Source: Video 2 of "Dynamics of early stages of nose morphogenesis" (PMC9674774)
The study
The author films living chicken embryos by time-lapse microscopy, from the flat early embryo (blastodisc) to later head stages, and tracks tissue movements to ask how the nose and other facial organs get their position and shape.

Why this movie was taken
It gives an overview of early embryo morphogenesis, before the closer views of the head region. The caption describes a 1.5-day embryo observed shell-less at magnification 4X; the text cites the movie for early stages (HH5). No genetic or drug treatment is mentioned. Imaging is in white light, without staining or fluorescence, with a double slit to enhance contrast, so grey levels do not report a marker. Single panel; scale bar 500 µm. Anterior appears to be to the left, and the view is probably dorsal, but neither is stated for this movie. Frame interval and total duration are not given.

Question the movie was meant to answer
How does the tissue of the early embryo move and change shape along the body axis and in the anterior region?

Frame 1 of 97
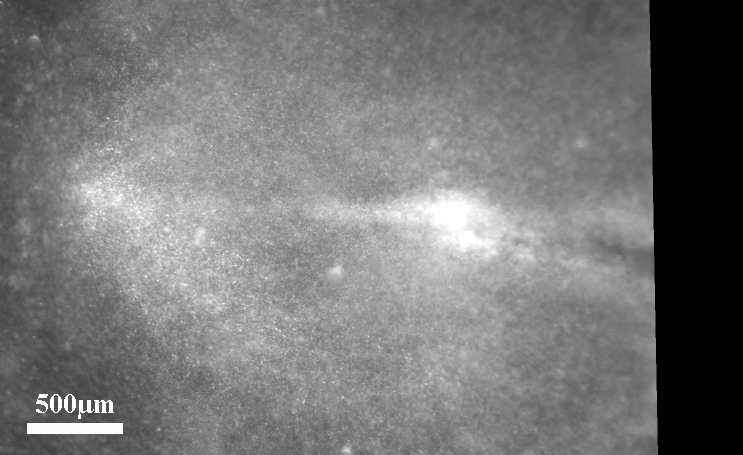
The embryo is still a flat sheet at about the head-process stage (HH5), late in gastrulation, with its axis laid down but no head raised. The dense knot on the midline is most likely Hensen's node, the organizer. The thin rod running about 0.7 mm anteriorly from it is the head process, the first notochord and prechordal tissue laid down by cells that left through the node. Behind the node, a dark furrow between paler ridges fits the primitive groove, where epiblast cells ingress to become mesoderm and endoderm. With no stain, brightness here reflects thickness and light scattering, so the node and rod stand out as packed tissue.

About 1.9 mm ahead of the node, a granular, arched front probably marks the anterior edge of the thickened embryonic tissue. The darker zone beyond it is probably thin area pellucida, as in the author's companion dorsal film, where such a dark crescent separates the embryo from the coarse, yolky area opaca. The presumptive neural plate lies between node and front, and no neural folds, head fold or somites are visible yet.

In chick embryos generally, the node next regresses posteriorly, leaving notochord behind, while convergent extension narrows and lengthens the plate and the head fold lifts anteriorly. The movie tests how these flows along the axis and at the anterior end shape the territory that later forms the face; a single frame cannot yet show movement.

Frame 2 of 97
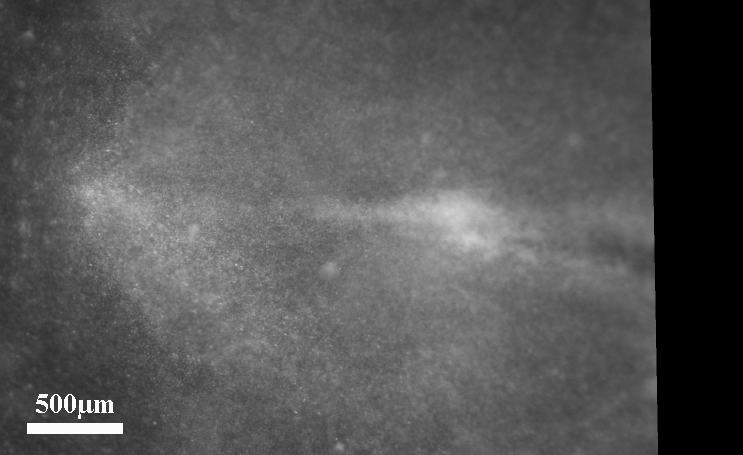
The embryo holds its late-gastrula layout over this interval. Hensen's node, the head process ahead of it and the primitive groove behind keep essentially the same spacing from one another and from the granular anterior edge of the embryonic tissue. Node regression and lengthening of the axis are therefore not yet measurable over one frame step. Cells are probably still ingressing and leaving the node, but individual cells cannot be resolved here. The node looks fainter because the whole field dimmed and softened, so this is not evidence that its tissue thinned or dispersed.

Several pale, blurred spots scattered over the embryo shift together by about 30 µm, mostly anteriorly, while the node and the anterior granular band do not follow. They are probably particles on the overlying vitelline membrane or in the fluid, sliding relative to the blastoderm, so their drift should not be read as tissue flow.

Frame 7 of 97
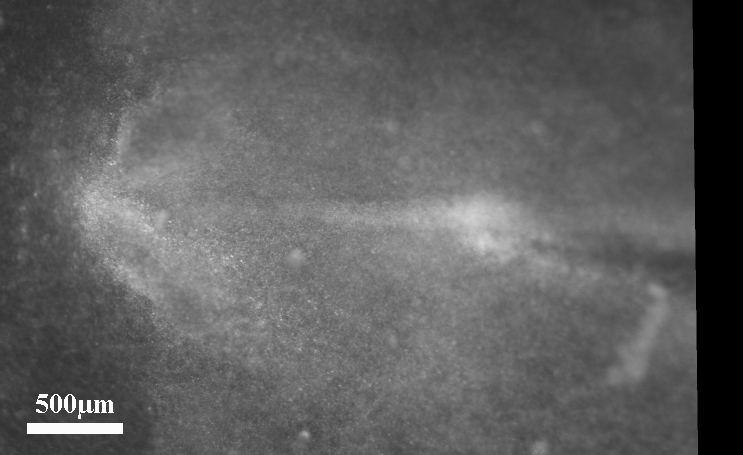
Hensen's node has begun to regress. It moves steadily posteriorly by about 80–100 µm while the granular anterior edge of the embryonic tissue stays nearly fixed, so the axis between them lengthens. The head process stretches with it: its faint anterior end hardly shifts as its nodal end retreats. This fits notochord being left behind the moving node, helped by convergent extension, although cell addition and cell intercalation cannot be told apart here. The spots thought to lie on the vitelline membrane drift the opposite way, so whole-field drift alone cannot explain the node's retreat; the blurred strip beside the groove drifts with them and is probably debris too.

Anteriorly, the granular band becomes a better-defined crescent, with a narrow rim and a darker pocket inside it on one side. The tissue there is probably thickening or starting to bend, perhaps a prelude to the head fold, but sharper focus could contribute and no raised fold is clear yet.

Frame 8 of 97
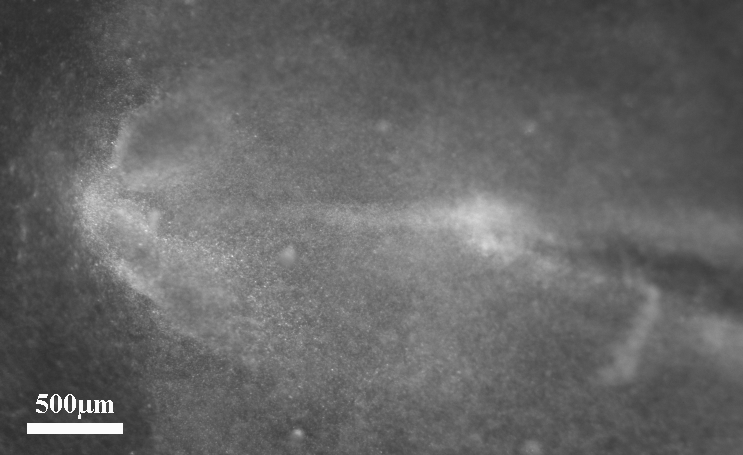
The embryo keeps lengthening its axis: Hensen's node retreats by perhaps another 20–30 µm while the anterior edge stays nearly fixed. That is close to the measurement limit for a soft-edged knot, but it continues the established direction, and the head process still joins the node as a continuous rod. The presumed membrane particles, including the blurred strip, again slide anteriorly by about 40 µm.

The anterior crescent gains definition on both sides of the midline. The first pocket and its rim stand out more strongly, and a second rimmed depression is clearer opposite. This paired pattern favours local bending or differences in tissue thickness over a one-sided irregularity. The pockets lie inside the embryonic tissue, not in the thin zone ahead of it, so they could precede the head fold and anterior neural folds. In a companion dorsal film, the author reads a similar dark depression with a horseshoe rim as the contracting eye territory; no fate is tracked here. Better focus may contribute.

Behind the node, the primitive groove runs on as a broad furrow between paler ridges. Its extra length comes from wider image coverage, not streak growth, and ingression itself cannot be resolved.

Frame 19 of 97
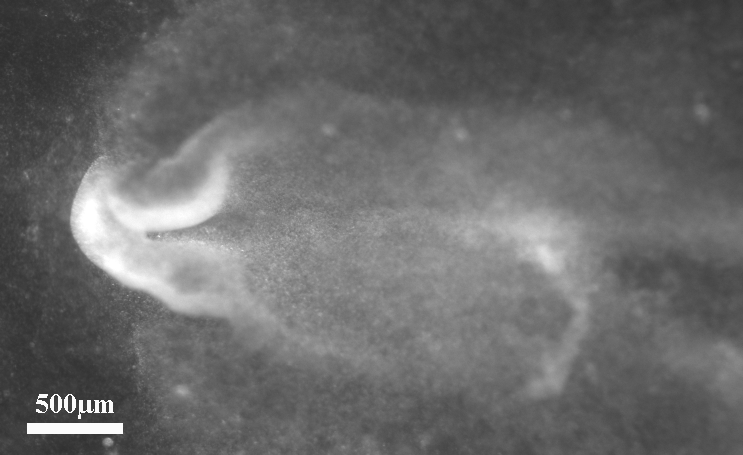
The head fold is now rising: the anterior crescent has become a smooth, thick lip with a sharp front edge that hardly advances. Behind it, two tissue ridges converge on a narrow midline cleft that opens posteriorly. The embryo lies ventral side down, so we look at its back and these are most likely the anterior neural folds flanking the neural groove. The rims sharpen first, then the cleft narrows as one ridge thickens and bulges across it, while its flank moves inward by roughly 0.2–0.3 mm. The opposite side moves less, so folding is asymmetric. The cleft's front end lies about 0.4 mm behind the lip, with the larger ridge starting to lap over the lip ahead of it. Apical constriction and medial push from surface ectoderm, known drivers in chick, may contribute.

Hensen's node retreats another 0.2–0.3 mm, though the drifting debris now touches it and blurs its position. The head process fades, probably through defocus or overlying plate thickening.

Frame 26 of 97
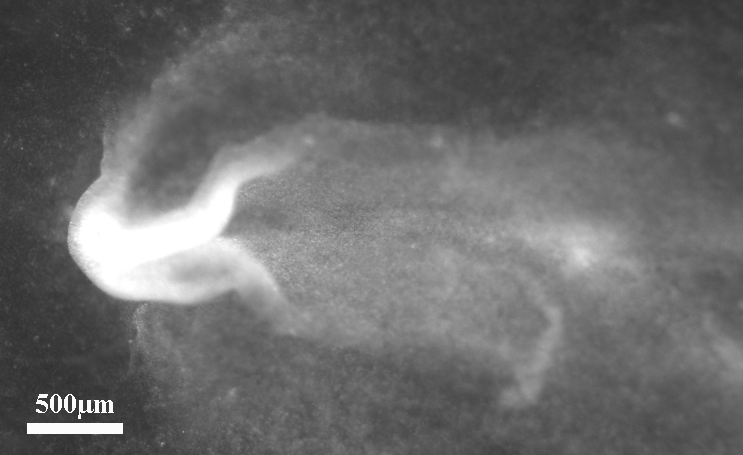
The anterior folds come into apposition, and the open plate keeps narrowing and lengthening. The cleft closes quickly at first, shrinking to a slit and then being covered as one ridge bulges against or over its partner; afterwards its open end retreats more gradually, by about 0.4 mm in all. Saturation hides the seam, so contact or overlap is clear but fusion is not.

The larger ridge's outer flank and the plate margin behind it shift inward by roughly 0.15–0.25 mm, and the opposite fold becomes better defined. The front lip barely advances, so tissue is mainly converging medially, probably through bending, lateral push and cell intercalation. A faint midline furrow behind the cleft fits a neural groove. The folds first touch about 0.4 mm behind the front of the head, not at its tip. In chick, first contact is at the future midbrain and closure then runs both ways (PMC13680966); spread backward is visible here, but the brain level of this contact cannot be assigned.

Hensen's node retreats about another 0.2 mm and separates from the anteriorly drifting debris, confirming that they move independently. No somites are distinguishable.

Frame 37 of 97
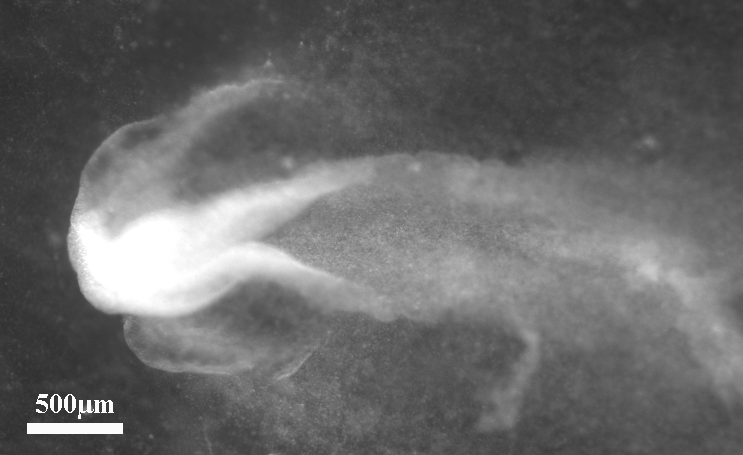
The neural folds now elevate farther back along the plate while the axis keeps elongating. The kinked larger ridge straightens and the opposite fold lengthens posteriorly by about 0.5 mm, giving a more symmetrical V. Both arms run into the plate margins, as neural folds do. The whole embryo shifts slightly sideways, but both margins still converge, narrowing the anterior open plate from roughly 1.1 to 0.8 mm. The cleft apex retreats only 0.1–0.2 mm, so lifting and convergence outpace closure; fusion remains unresolved.

Hensen's node regresses steadily by another 0.35 mm. The front lip hardly advances, consistent with continued convergent extension. The axis behind the node bends to one side, perhaps from uneven tension in culture.

Beside the head, thin sheets acquire sharp, curved rims, first on the larger ridge's side, then opposite. They are probably lateral folds of the head fold or expanding amniocardiac vesicles. No somites are distinguishable.

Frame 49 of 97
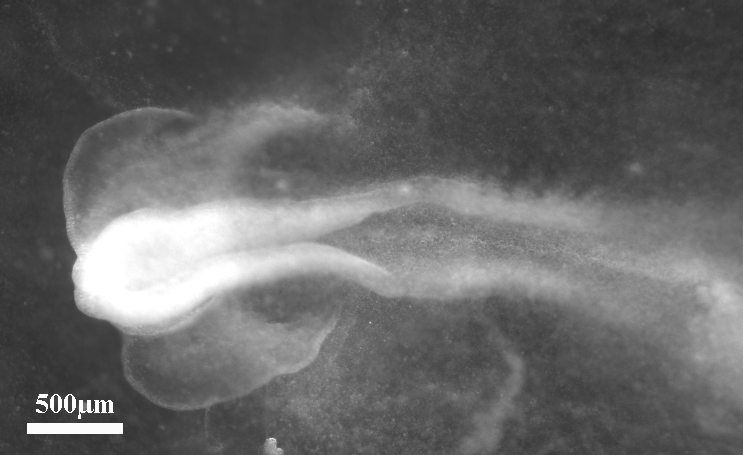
The neural plate is rolling up further back, its two folds turning from an open V into nearly parallel walls around a narrow groove. Their margins converge steadily, narrowing the plate just behind the cleft from about 0.85 to 0.6 mm while the line of apposition extends only about 0.2 mm posteriorly. The folds now grade into raised margins that brighten well behind the head. Convergent extension and medial push from the flanking ectoderm probably act together. A faint boundary persists between the apposed ridges, so fusion is still not shown.

The dense node region regresses another 0.3–0.4 mm toward the edge of view. The head tip stays almost fixed and rounds off, while the head's greatest width hardly changes.

Beside the head, the thin sheets swell into smooth lobes, the smaller side's rim advancing outward by nearly 0.2 mm and becoming continuous. Fluid-filled amniocardiac vesicles are plausible, but spreading membrane folds could look similar. On the larger fold's side, the trunk's outer edge becomes jagged posteriorly, with a few shallow teeth about 130–170 µm apart. That regular spacing suggests the first somites separating from the paraxial mesoderm, although block outlines are not yet clear.

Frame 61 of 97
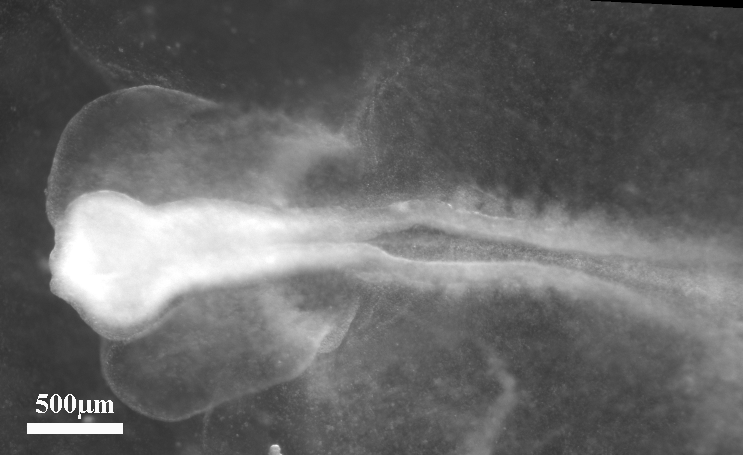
The forebrain is now ballooning sideways while the rest of the neural tube narrows. Paired bulges widen the head from roughly 0.65 to 0.75 mm, and a waist deepens steadily behind them, first clear on the larger fold's side. They are probably early optic vesicles evaginating from the prosencephalon; saturation hides the lumen, so surface ectoderm or mesenchyme could contribute.

Behind the head, the folds run almost parallel, leaving a lens-shaped opening that shrinks from about 0.35 to 0.17 mm. They also converge farther back. The opening lies just ahead of and beside the first somites, which fits the rhombocervical neuropore: in chick, closure running back from the midbrain pauses in the future hindbrain, leaving this gap at the hindbrain–spinal boundary (PMC13680966).

The teeth beside the trunk plate sharpen into rounded blocks about 150 µm apart, clearest on one side, so somites are now segmenting the paraxial mesoderm.

The head tip advances about 0.1 mm while the trunk landmarks barely shift, so the head is lengthening forward, though realignment may add to the figure. The pockets beside it retreat posteriorly, perhaps as the foregut lengthens beneath. The node region has largely left view.

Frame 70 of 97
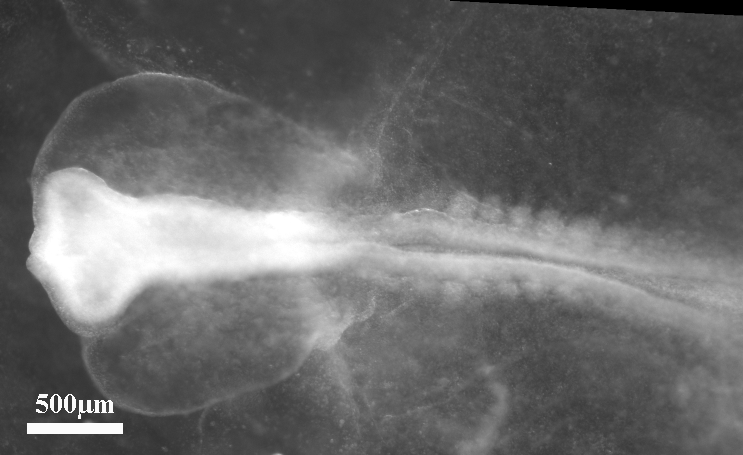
The forebrain continues to evaginate sideways while the neural tube behind it narrows toward closure. The paired bulges gradually widen the head from about 0.75 to 0.85 mm and become more angular, with a sharper waist. Both now show a slightly darker centre inside a bright rim, as expected of a hollow vesicle, which strengthens the optic vesicle reading, though saturation still limits it. A small midline notch persists at the tip, perhaps marking the anterior neuropore.

The lens-shaped opening near the hindbrain–trunk boundary shrinks steadily from about 0.17 mm to a slit near 0.05 mm. The folds are close together, but fusion is not resolved.

Somites are now distinct on both sides, about five or six blocks on the clearer one, supporting the earlier inference. Some blocks probably gained contrast rather than newly forming. The head tip advances about 0.1 mm while the trunk moves less, so the axis is probably still elongating. Tissue at the posterior ends of the lateral lobes draws closer to the midline, possibly foregut and heart-forming folds, but no heart tube is visible.

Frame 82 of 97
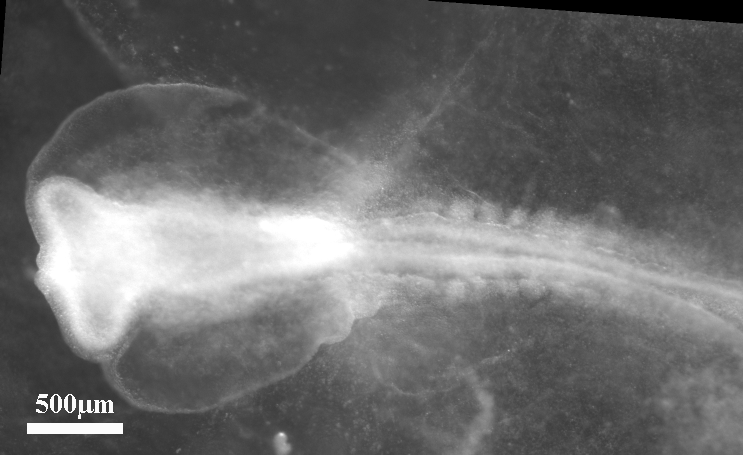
The forebrain is pushing its optic vesicles outward into distinct, narrower lobes. Their combined span grows steadily from about 0.8 to 0.95 mm, and their darker centres sharpen inside bright walls, strengthening the hollow-vesicle reading. The midline tip stays notched and does not advance, so growth here is mainly lateral. The notch may still be the anterior neuropore, but closure cannot be judged.

Behind the vesicles, a granular, soft-edged strip spreads beside the brain and hides its once sharp flank. On the smaller lobe's side, its outer edge moves outward by about 0.15 mm in the second half of the interval. Emigrating cranial neural crest is the likeliest source: chick midbrain crest is already migrating at the eight-somite stage (PMC3439457), and a companion dorsal film described as ending in crest migration shows the same kind of strip. Head mesenchyme, forming foregut and heart beneath, or defocus could still contribute.

The remaining opening near the hindbrain–trunk boundary closes to a thin line, and the trunk folds farther back also draw together, though fusion is unresolved. Somites flank this stretch, but shifting contrast prevents counting new ones. The lateral lobes' posterior ends remain near the midline, with oblique strands leading away, perhaps forming vitelline veins; no heart tube is visible.

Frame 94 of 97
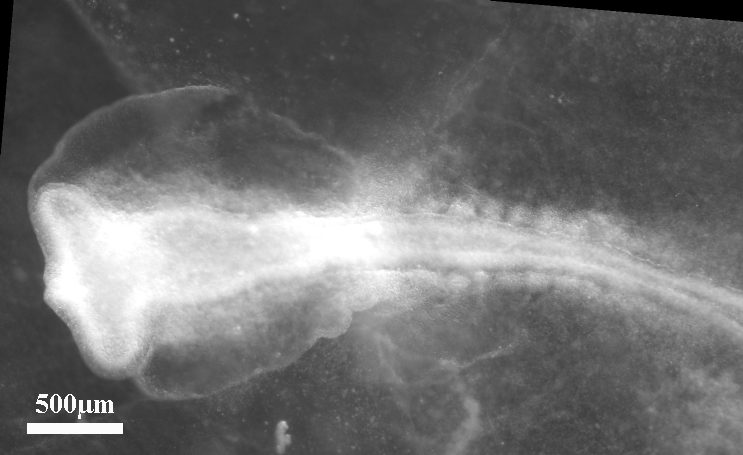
The forebrain keeps pushing out its optic vesicles, which now span slightly over 1.0 mm, up from about 0.95 mm. Their growth remains mainly lateral, as the notched tip does not advance. A bright outline re-emerges along the brain behind them, bulging gently behind a narrower neck, probably where the midbrain is separating from the forebrain.

Granular, faintly streaked tissue lies outside this wall. On the smaller lobe's side its edge spreads another 0.1 mm or so outward and the strip reaches farther backward. Steady spread outside a sharper wall argues against defocus and favours migrating crest, although head mesenchyme remains possible and no cells can be tracked.

The dense wedge where the lateral lobes meet the axis shifts posteriorly by about 0.15 mm, while the somites barely move. It probably marks the foregut lengthening as its portal retreats and the heart-forming folds converge beneath; no heart tube is resolved. The smaller lobe's rim also draws inward by some 70 µm, so that lobe is no longer expanding. Far to the side of the posterior trunk, a mottled patch breaks into islands, possibly blood islands of the forming yolk-sac vessels. The trunk midline line fades, consistent with closure but not proof of fusion.

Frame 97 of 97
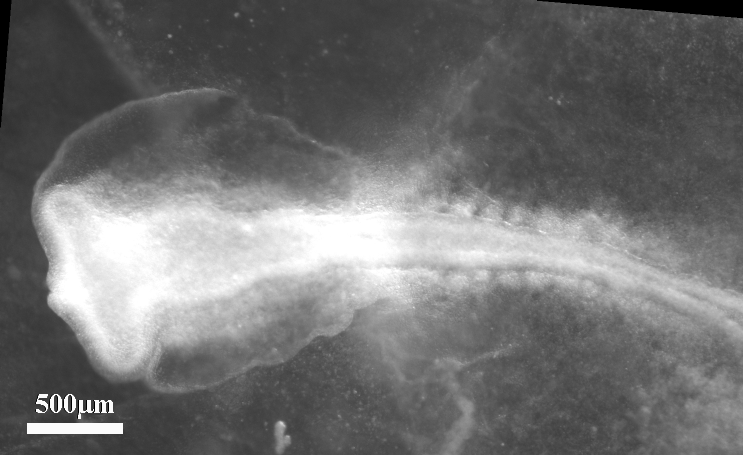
The head keeps its layout of optic vesicles, brain and flanking granular tissue, with only slight further growth. The optic vesicles gain perhaps 20 µm in combined span, near the measurement limit, and the one on the smaller lobe's side is more sharply indented where it joins the brain, consistent with the stalk beginning to narrow.

The thin lobes beside the head continue to change more than the brain. The smaller one's rim draws inward by about 45 µm and its front corner retreats about as far, while the granular tissue beside the brain hardly spreads, so the dark pocket between them shrinks. The larger lobe's rim also moves in slightly. Collapse or tension in these sheets, or tucking of the body folds beneath the head, could explain this. The dense wedge behind shifts perhaps another 50 µm posteriorly, consistent with continued foregut lengthening.

Somites flank a narrow, nearly stationary neural tube. The movie thus ends with optic vesicles in place but no nasal placode or pit resolved. In this dorsal view, the nasal territory lies in front of and somewhat beneath the forebrain, out of sight; lateral forebrain growth has set out the region around which, in chick, the nose forms later.

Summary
The embryo turns a flat sheet into a head and neural tube by lengthening along the midline while its plate converges and folds. The frame interval is unknown, so times are frame numbers. At frame 1, Hensen's node sits behind the head process, about 1.9 mm from the anterior edge of the embryonic tissue. By frames 7–8 the node is regressing while that edge stays nearly fixed. The head fold rises by frame 19, and the neural folds meet by frame 26, first about 0.4 mm behind the front. Neural folds then lift farther back, and the anterior open plate narrows from about 1.1 to 0.8 mm by frame 37 as thin lobes spread beside the head. Somites first show as regular teeth by frame 49, are clear blocks on one side by frame 61 and distinct on both sides by frame 70. Around frame 61 the forebrain bulges sideways. The probable optic vesicles span about 0.85 mm at frame 70 and 1.0 mm at frame 97. The hindbrain–trunk opening, probably the rhombocervical neuropore, shrinks to a line by frame 82, although fusion is never resolved. Granular tissue, probably neural crest, spreads beside the brain, and the lobes finally draw inward.

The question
The movie answers partly. Along the axis, tissue extends mainly because the node retreats, by about 1.3 mm, from a nearly fixed anterior edge (frames 1–49). The plate converges toward the midline and folds into a tube, with apposition spreading posteriorly from the head (frames 19–82). The head tip then advances about 0.2 mm (frames 49–70). Anteriorly, the direction of shape change switches: the trunk and hindbrain tube narrows while the forebrain widens laterally, with no further advance of its tip after frame 70. The overall shape changes are clear. Cell flows, tissue depth and the forces responsible are not resolved, realignment limits small displacements, and timing is missing, so rates cannot be given. The nasal territory lies at the front and somewhat beneath, hidden in this dorsal view, so the link to the nose stays indirect.

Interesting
1. One fold thickens and bulges across the midline first (frames 19–26), and the lobe on that side stays larger through frame 97. In a dorsal view with the head in this direction it is the embryo's right side, unless the image is mirrored. This could reflect early left–right patterning, uneven tension or a tilted view. The asymmetry is clear; its cause is uncertain. Filming many embryos from known sides, with Nodal or Pitx2 staining, would test it.

2. The lateral lobes are smooth and swollen at frame 70, but by frame 97 the smaller one has drawn inward with a scalloped edge. Fluid pressure or tension may have dropped, or body folds may be tucking under the head; culture damage is possible. The shape change is clear, its meaning a guess. Optical coherence tomography, puncture and laser cuts could separate these.

3. Granular tissue spreads beside the brain by about 0.25 mm on one side (frames 76–94), probably cranial neural crest, which contributes to the face in chick. Midbrain crest migrates at this stage (PMC3439457), and a companion dorsal film described as ending in crest migration shows a similar strip. My confidence is moderate, since no cells are tracked and head mesenchyme could look the same. HNK-1 or Sox10 staining, or labelling the dorsal neural tube with DiI and tracking cells, would decide.

